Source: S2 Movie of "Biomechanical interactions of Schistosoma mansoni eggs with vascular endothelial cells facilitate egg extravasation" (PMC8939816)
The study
The authors place eggs of the parasitic blood fluke S. mansoni, isolated from infected hamster livers, on confluent monolayers of human umbilical vein endothelial cells in culture. They compare live mature, live immature and killed eggs, and study how the endothelial cells respond, by electron microscopy, confocal microscopy and measurements of the forces cells exert on soft gels.

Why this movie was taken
It shows a live mature egg, which holds a larva (the miracidium) inside a rigid shell, with endothelial cells after 24 h of co-culture. It is linked to a figure in which cells and eggs sit on a fibronectin-coated elastic hydrogel containing fluorescent beads; no beads are evident in the frames supplied. Single greyscale panel that looks like transmitted light, with no fluorescent marker, printed clock or scale bar. The large oval object is taken to be the egg. 61 frames; the frame interval is not stated. Mature eggs are roughly 100 x 30 x 30 µm.

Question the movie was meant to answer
What, if anything, changes inside the egg and in the cells around it during the recording?

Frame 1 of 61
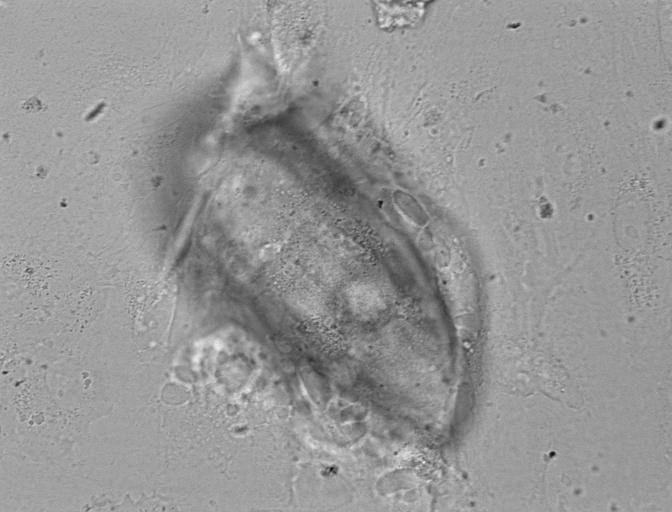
A live *Schistosoma mansoni* egg lies among human endothelial cells, and the two partners could generate movement in different ways. The egg encloses a miracidium, a larva with body-wall muscle, cilia and flame cells, inside a stiff shell of cross-linked protein whose fine pores let secretions out. Endothelial cells normally form a flat sheet, holding fibronectin through integrins and pulling on it with actomyosin. In infected vessels, endothelium is known to grow over lodged eggs, an early step toward their leaving the bloodstream. The recording can test whether the larva is active and whether the cells respond to it, crawl by themselves or stay put.

After 24 h together, cells have gathered closely around the egg. Taut, thin processes run along one flank and converge at one pole, suggesting attachment and tension, while rounded, vesicle-filled cell material crowds the opposite flank; some of it may be stressed or dying. Farther away, cells remain thinly spread, visible mainly by their granules. Inside the shell, granular patches surround a paler rounded area, probably larval tissue, although no organ can be named with confidence. Whether cells cover the egg's top cannot be judged in this single focal plane, and one frame cannot show whether the larva is moving.

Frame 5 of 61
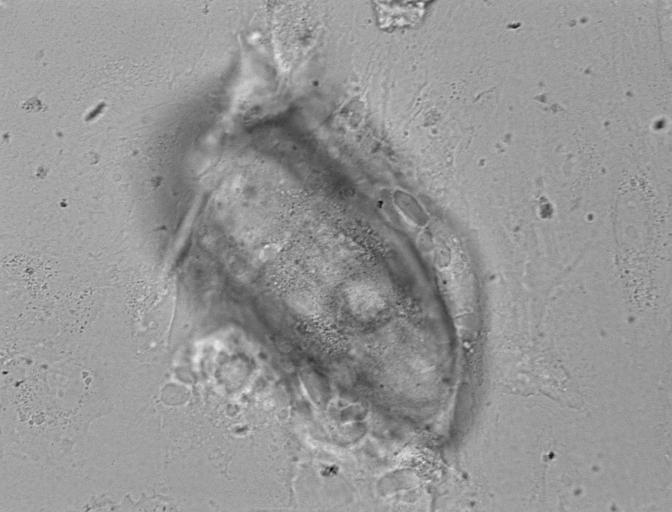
The larva inside the egg is probably alive and begins to draw up one end. Up to frame 4 its fine, even tissue reaches close to the egg's pole. In the last step alone, the end beyond the pale rounded area gathers into a paler mass with a short bright streak, and a rounded margin starts to form, with darker space between it and the shell tip. Tissue moving back from the pole fits a body-wall contraction. In other work, the miracidium's body wall carries a grid of circular and longitudinal muscle (PMC11349301), and twitching inside the shell is used as a sign of a viable egg (PMC3078923). The pale area and granular patches keep nearly the same places, so the whole larva is not turning. Cilia or flame cells could add finer flicker, but neither can be resolved here.

The shell keeps its overall outline, and the endothelial processes and vesicle-filled cells around it stay in place. Because these neighbours remain equally sharp, a general focus drift is an unlikely cause. So far, the larva moves within its shell without a visible response from the cells, though this interval may be too short for cells to crawl.

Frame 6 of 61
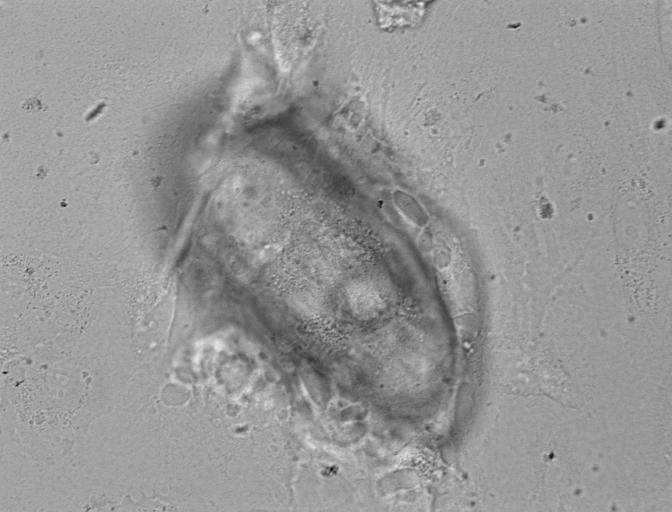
The larva's contraction deepens, drawing the soft end further from the pole. The rounded margin is now clear, and a broad dark band separates it from the shell tip. The margin sits back from the tip by roughly an eighth of the egg's length. The short bright streak has broadened into a brighter patch within the pale mass, so it was probably a tissue fold or fluid-filled gap reshaped as the end shortened. Longitudinal body-wall muscle pulling on soft, fluid-filled tissue would explain this, although tissue rolling through the focal plane could add to it. Small rounded granular details appear between the mass and the pale rounded area, where tissue is being pushed together.

The pale rounded area shifts only very slightly, in the same direction as the soft end, and the main granular patches hold their positions, so most of the shortening happens at this end. The shell and the bordering endothelial cells show no clear displacement, so there is still no sign that larval movement is transmitted to them.

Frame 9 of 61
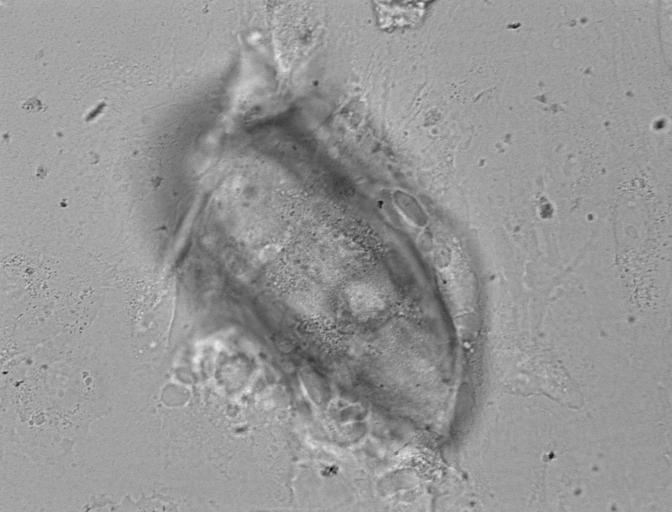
The larva's soft end relaxes and spreads back toward the pole of the egg, completing what looks like a contraction and release. At first its pale mass still ends in a rounded margin, with a darker band separating it from the shell tip. The mass then grows more diffuse, and by the last frame the band has largely gone and finer, more even texture reaches nearer the tip, much as before frame 5. Body-wall muscle working against fluid-filled tissue could do this: circular muscle lengthens the end while longitudinal muscle shortens it. Tissue rolling through the focal plane could look similar.

The pale rounded area and granular patches stay put, so the movement remains local. The shell and the endothelial cells against it show no clear displacement, so the rigid shell probably absorbs most of this weak force.

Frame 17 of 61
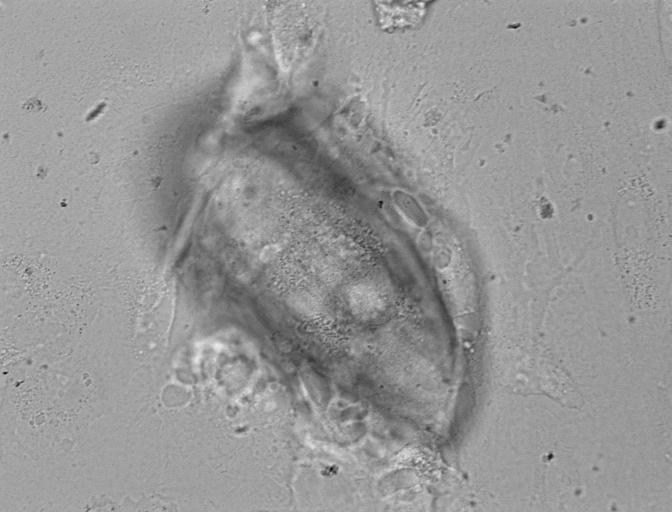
The larva has gone comparatively quiet, with only weak, local shifts in its soft end. The tissue there stays spread toward the pole, and its pale texture changes subtly from frame to frame. By the last frame a faint rounded margin shows within it, which could be a slight new drawing-up or just tissue passing through focus. Nothing matches the rounding and release seen earlier, and the pale rounded area, granular patches and small bright body keep their places.

A burst followed by a lull fits intermittent body-wall contraction better than steadily drifting loose contents, though it does not prove it. Restrained movement would be expected here: in other work, the osmotic drop on reaching fresh water is the main cue for the larva to become active and hatch (PMC2575399), and culture medium gives no such cue.

The endothelial cells do change, but slowly. Vesicles in the crowded cluster shift individually, and the thin edge of an outlying cell has become a smoother, more continuous line. This gradual remodelling has no step that could be tied to the earlier contraction.

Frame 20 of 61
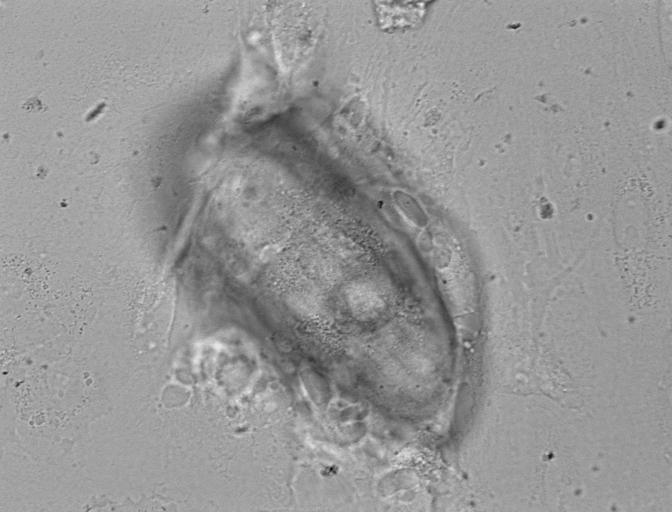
The larva draws up its soft end a second time, ending the lull. Its tissue stays spread toward the pole for most of the interval. Then, within the last frame step, it forms a pale mass with a rounded margin, and a darker band again separates it from the shell tip. The margin forms at the same distance from the tip as in the first contraction. Recurrence at the same place, with a quick onset after a rest, strengthens the case for intermittent body-wall contraction over drifting loose contents. Small dark specks overlying this end keep their positions, so a focus shift is unlikely. The pale rounded area barely moves, so the contraction remains local.

In the same step, the endothelial cell draped over the egg's opposite pole changes abruptly: a short stretch of its border against the egg folds into a dark notch. A cell edge letting go or slipping would look like this. The timing suggests a tug from the larva, but the notch lies almost a whole egg length from the moving end, the shell does not shift, and the first contraction had no such effect, so coincidence is just as possible. The other cells around the shell stay in place.

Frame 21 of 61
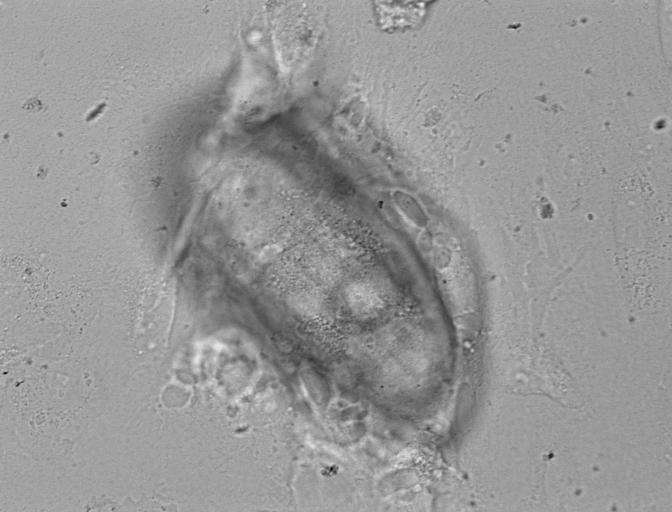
The larva's second contraction deepens and reaches its full extent. The soft end is smoother and rounder, the dark band toward the tip is broader, and a small bright spot now stands out at the very tip of the shell, where the end has pulled away, probably fluid-filled space. As in the first contraction, the end gathers mostly in one frame step and finishes in the next, which fits active shortening of body-wall muscle. The pale rounded area is carried very slightly with the retreating end, so a little of the pull reaches the main body.

The endothelial cells stay as they were one frame ago. The dark notch in the cell border at the opposite pole persists, so that small change was lasting, not a recoil that springs back. The flank cell keeps its distinct rounded vesicle, already present from the start, and the vesicle-filled cluster shows no sudden shift. The further shortening of the larva therefore brings no further visible response from the cells.

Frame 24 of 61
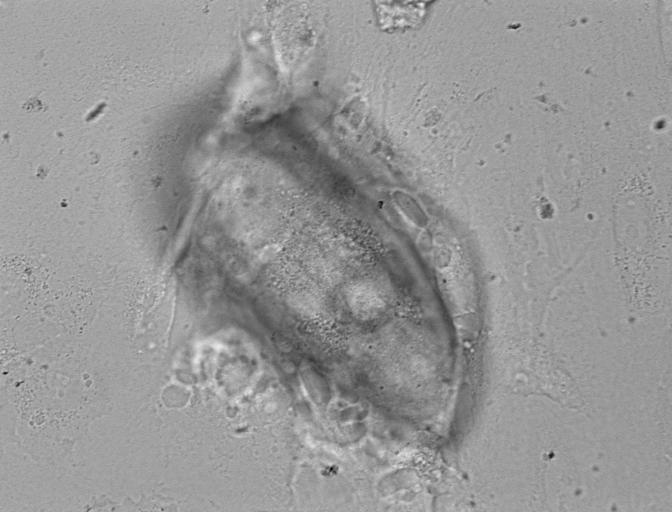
The larva begins to let its soft end go again. The end stays rounded through frame 22, with the dark band still separating it from the shell tip. At frame 23 its margin softens only a little. Most of the change comes in the last step, when the margin blurs, the band narrows and fine texture starts to refill the space toward the pole, though a pale patch of gathered tissue remains at frame 24. A gradual return fits body-wall muscle relaxing and the compressed tissue filling out again, although tissue rolling through the focal plane remains possible. The pale rounded area slips back to its resting place and the granular patches hold theirs, so the larva is not turning.

The endothelial cells keep their arrangement. The notch in the cell border at the far pole stays dark as the larva relaxes, so it does not follow the larva's movement back. Vesicles in the crowded cluster continue their slow, individual shifts. The shell and bordering cells do not visibly recoil, so there is still no sign of direct mechanical coupling in the release.

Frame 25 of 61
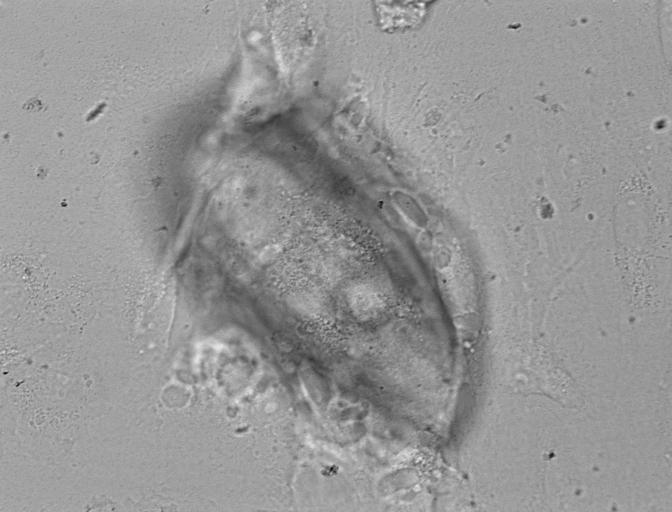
The larva completes its second release, with its tissue spreading more evenly toward the pole. The pale patch that remained at frame 24 has blurred into fine, slightly streaked texture, and the darker zone toward the tip has gone. Body-wall muscle that has stopped squeezing, letting soft tissue and fluid redistribute, would explain this, although tissue moving through the focal plane could contribute. The release has been gradual, taking two to three frames from its first softening.

Faint rounded outlines are now clearer where the soft end meets the pale rounded area and granular tissue. They may be small tissue folds or loose granules exposed by the movement, but cannot be identified. The granular patches and pale area hold their positions, so the larva's main body remains at rest.

The flank cell keeps its rounded vesicle and the neighbouring endothelial cells show no clear movement, so again nothing indicates that they respond to the larva's relaxation.

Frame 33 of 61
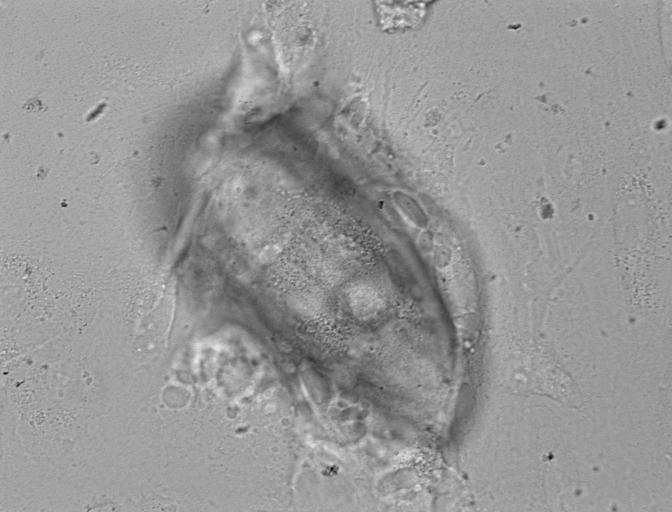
The larva enters a second lull, keeping its soft end spread toward the pole after the release at frames 23 to 25. Its texture shifts subtly, and a faint curved border shows where the soft end meets the granular tissue, but it neither rounds up nor re-forms a dark band at the tip. A pause after each of two contraction cycles fits intermittent muscle activity.

The larva's main body is at rest too. The pale rounded area hardly moves, and the granular tissue around it keeps its pattern, with only fine changes in contrast that do not show granules travelling.

The endothelial cells go on remodelling slowly. The flank cell's rounded vesicle is creeping along the shell by a small fraction of its own width, vesicles in the crowded cluster keep rearranging, and the notch in the cell border at the far pole persists. None of this speeds up after the second contraction, so the cells show no visible delayed response to it over this interval.

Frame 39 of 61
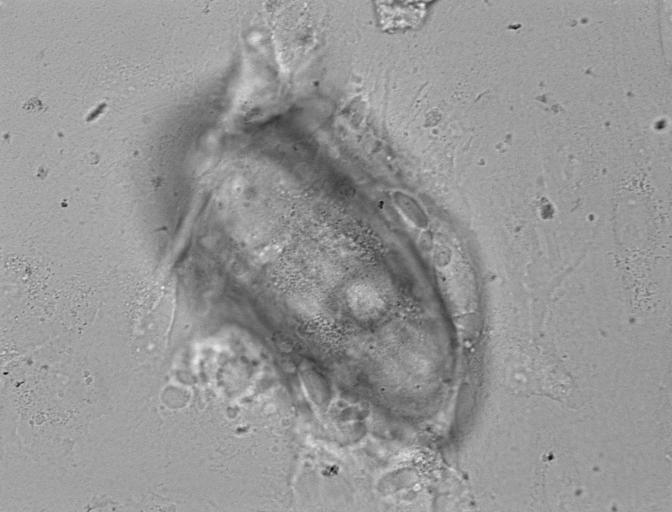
The larva draws up its soft end a third time, ending the second lull. Through frame 38 the tissue stays spread, with fine texture reaching close to the pole. In the last step alone, it gathers into a pale mass with a rounded margin, and a darker band separates it from the shell tip. The margin forms at the same place as in the first two contractions. The same shape returning after another rest makes passive drift of loose contents still less likely and supports intermittent body-wall contraction, probably by longitudinal muscle. The first two contractions each made about half or more of their movement in one frame step and completed it in the next, so this one may not yet be at its full extent. The missing frame interval prevents estimating its speed.

The pale rounded area is drawn very slightly toward the main body, and the granular patches move less still, so the pull fades before it can shift the rest of the larva. The fixed specks stay put, arguing against refocusing.

The shell does not visibly bend. The notch in the cell border at the far pole does not deepen and no other endothelial cell jumps, unlike at the second contraction's onset. A slower cellular response could not appear this soon.

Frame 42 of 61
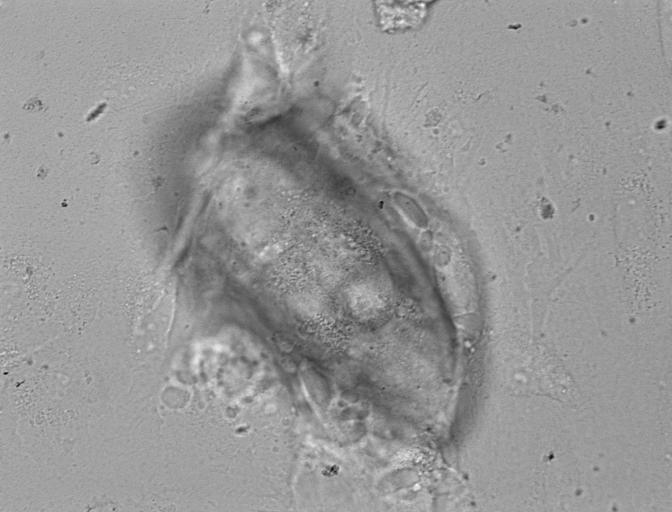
The larva lets its soft end go a third time, completing another cycle of drawing up and release. The tissue stays gathered through frame 41, with its rounded margin and the darker band toward the tip only slightly altered. In the last step it spreads, and fine, even texture replaces both and reaches close to the pole. A short hold and then release fits body-wall muscle staying shortened before relaxing. All three drawn-up phases have lasted about three to four frames, which suggests a repeated, stereotyped movement, though this release is more abrupt than the second.

As the end spreads, a curved border sharpens beside the pale rounded area and the small granular patch next to it looks more compact, so the returning tissue probably presses lightly on its neighbours. The pale area settles back to its resting place.

The fixed specks, shell, flank-cell vesicle and endothelial processes do not visibly jump, so the release, like the contraction, passes without a detectable pull on the cells.

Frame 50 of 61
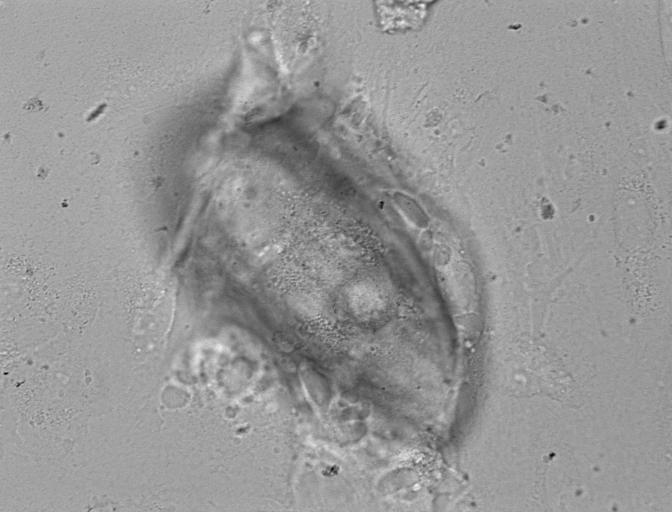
The larva has entered a third lull. Its soft end stays spread toward the pole, without the rounded margin or dark band of a new contraction. The fine texture there becomes smoother and more diffuse, with a broad paler patch near the shell wall, probably as relaxed tissue and fluid settle, although tissue drifting through focus would look similar. The pale rounded area keeps its place, and the granular patches vary only slightly.

A rest has now followed each of the three releases, so the movement fits occasional muscle activity in a restrained larva, not continuous writhing. Lying still between contractions is not evidence that it is dying.

The endothelial cell at the far pole meanwhile loses most of the dark notch that appeared at frame 20, its border smoothing out over many frames, while the larva rests. Such slow recovery fits a cell edge re-spreading by itself. The thin edge of the outlying cell also looks fainter and more broken by frame 50. Both belong to gradual remodelling, and neither is timed to the larva.

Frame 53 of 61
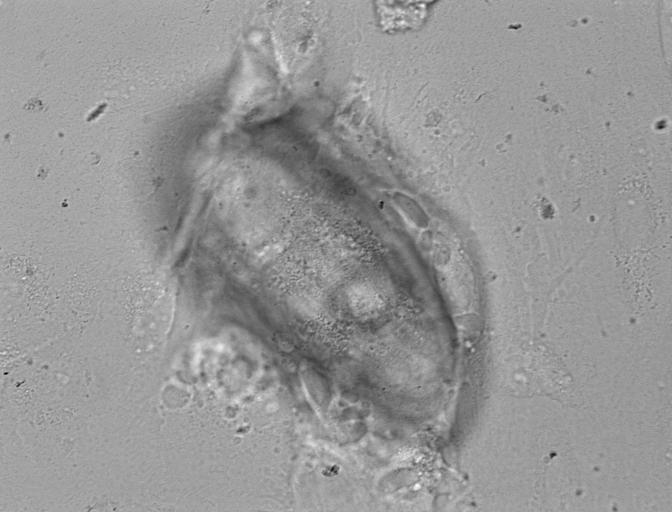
The larva draws up its soft end a fourth time, ending the third lull. Its fine texture stays spread toward the pole through frame 52; in the last step, it gathers into a pale mass with a rounded lower margin, and a darker zone opens toward the shell tip. The movement is only about half as far along as at the onsets seen at frames 20 and 39, so it was probably caught early. The small granular patch beside the pale rounded area also looks slightly stretched, perhaps by the shortening tissue, while the pale area itself keeps its place.

Onsets now fall at frames 5, 20, 39 and 53, with rests between contractions of roughly 11, 14 and 11 frames. If the frame interval is constant, this suggests recurring but not strictly regular muscle activity, probably driven by the larva's own nervous system.

The shell, flank-cell vesicle and attached endothelial processes show no visible pull as this contraction begins.

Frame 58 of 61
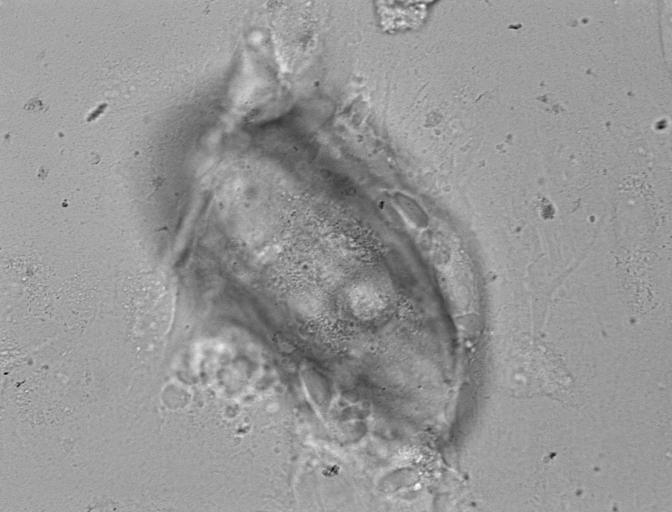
The larva deepens its fourth contraction, holds it briefly and lets go. The end draws up further at frame 54 and stays gathered through frame 56, with its pale mass shifting and brightening slightly near the shell wall, so the held tissue is not completely rigid. Between frames 56 and 57 its rounded margin disappears and the darker zone toward the tip fills in. By frame 58, fine, faintly streaked texture again reaches close to the pole.

This contraction built up over about two frame steps and was released mostly in one, like the third, whereas the second was released more slowly. Drawing up and release therefore take similar times, which would fit longitudinal muscle shortening the end and circular muscle or elastic recoil extending it again, though the fibres cannot be seen. The pale rounded area and main granular patches return to or hold their places, keeping the movement local.

The shell, flank-cell vesicle and endothelial processes again show no clear displacement. Forces too small to move the cells would not show here.

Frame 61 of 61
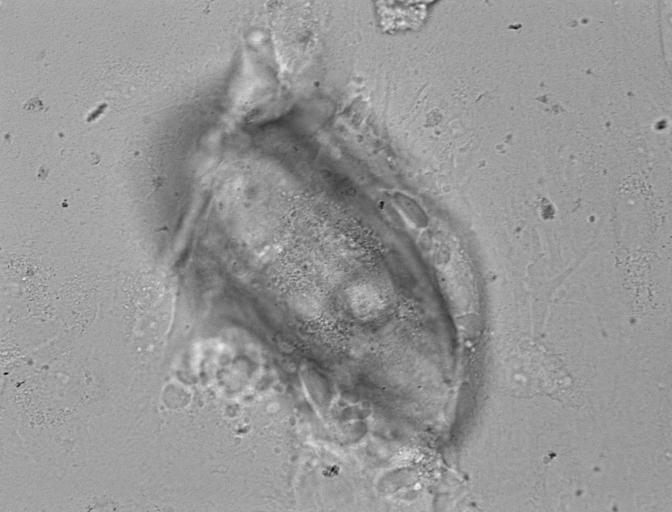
The larva is at rest again at the end of the recording, its soft end spread toward the pole after the fourth release. The faint streaks left there at frame 58 soften into more even texture, probably as relaxed tissue and fluid settle, and no rounded margin or dark band returns. The pale rounded area, granular patches and small bright body hold their places, with only slight changes in granule contrast. A fourth pause fits the earlier pattern, but three frames are too few to time it.

The flank cell keeps its vesicle, and the endothelial processes stay attached. Over the whole movie, the larva shows brief, local, recurring movements that support its being alive after 24 h with the cells. The cells remodel gradually throughout: the flank vesicle has crept by about a fifth of its width and the crowded cluster has rearranged. Their one conspicuous abrupt change, the notch at the far pole, coincided with the second contraction but with none of the others, and has since disappeared, so a link to larval movement remains unproven. Slower responses, for example to egg secretions, remain untested here.

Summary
A miracidium lies within a stiff, porous shell, while human endothelial cells hold and remodel around it. The larva remained alive, mostly resting. It drew up one soft end near frames 5, 20, 39 and 53, each time building up over about two frames to the same place, roughly an eighth of the egg's length back from the tip. It stayed drawn up for about three to four frames and had spread again by about frames 9, 25, 42 and 57. The pale rounded area was carried very slightly with each contraction and returned; the main granular tissue stayed in place. Body-wall muscle working against soft, fluid-filled tissue probably drives this, although fibres cannot be seen.

The endothelial cells changed gradually and throughout. Vesicles in the crowded cluster rearranged, the flank cell's vesicle crept by about a fifth of its width, and an outlying cell's thin edge was reshaped. One abrupt change stood out: at frame 20 a small dark notch formed in the cell border at the pole opposite the moving end, then faded between about frames 37 and 54. The cells stayed around the egg, and the shell did not visibly bend or shift.

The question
Partly answered. The larva changes inside the egg: four contractions and releases show recurring local movement, which in other work is a sign of a viable egg (PMC3078923). Fixed specks near this end make a focus shift unlikely. The surrounding cells remodel gradually, but three of four contractions pass without any visible pull or recoil. The notch at frame 20 coincides with the second contraction, yet it is a single case far from the moving end and did not reverse on release.

The movie cannot show why the cells change. That needs immature or killed eggs and cells without eggs. Without a frame interval, speeds are unknown and brief larval movements may be missed; without visible beads, cell forces cannot be measured.

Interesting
1. The larva repeats a stereotyped contraction after rests of roughly 11, 14 and 11 frames. Its nervous system may trigger it, while the lack of the freshwater hatching cue keeps it restrained. I am confident of the recurrence, but not of any rhythm. Fast, timed imaging across salt concentrations, with reversible paralysis, would test this.

2. Taut processes line one flank, whereas vesicle-filled material crowds the other. This could reflect uneven attachment, local secretions or dying cells. The asymmetry is clear in this egg, but its cause is a guess. Adhesion and death markers, compared around many live and killed eggs, would separate these explanations.

3. Larval movement mostly leaves the shell and attached cells unmoved, so the cells may sense the egg mainly through its surface and secretions. The notch at frame 20 could be an exception, if a weak tug freed a cell edge already under tension, or a coincidence. My confidence is low, since small forces would escape notice. Force mapping synchronised with larval imaging over many contractions, plus egg secretions delivered without eggs, would test it.

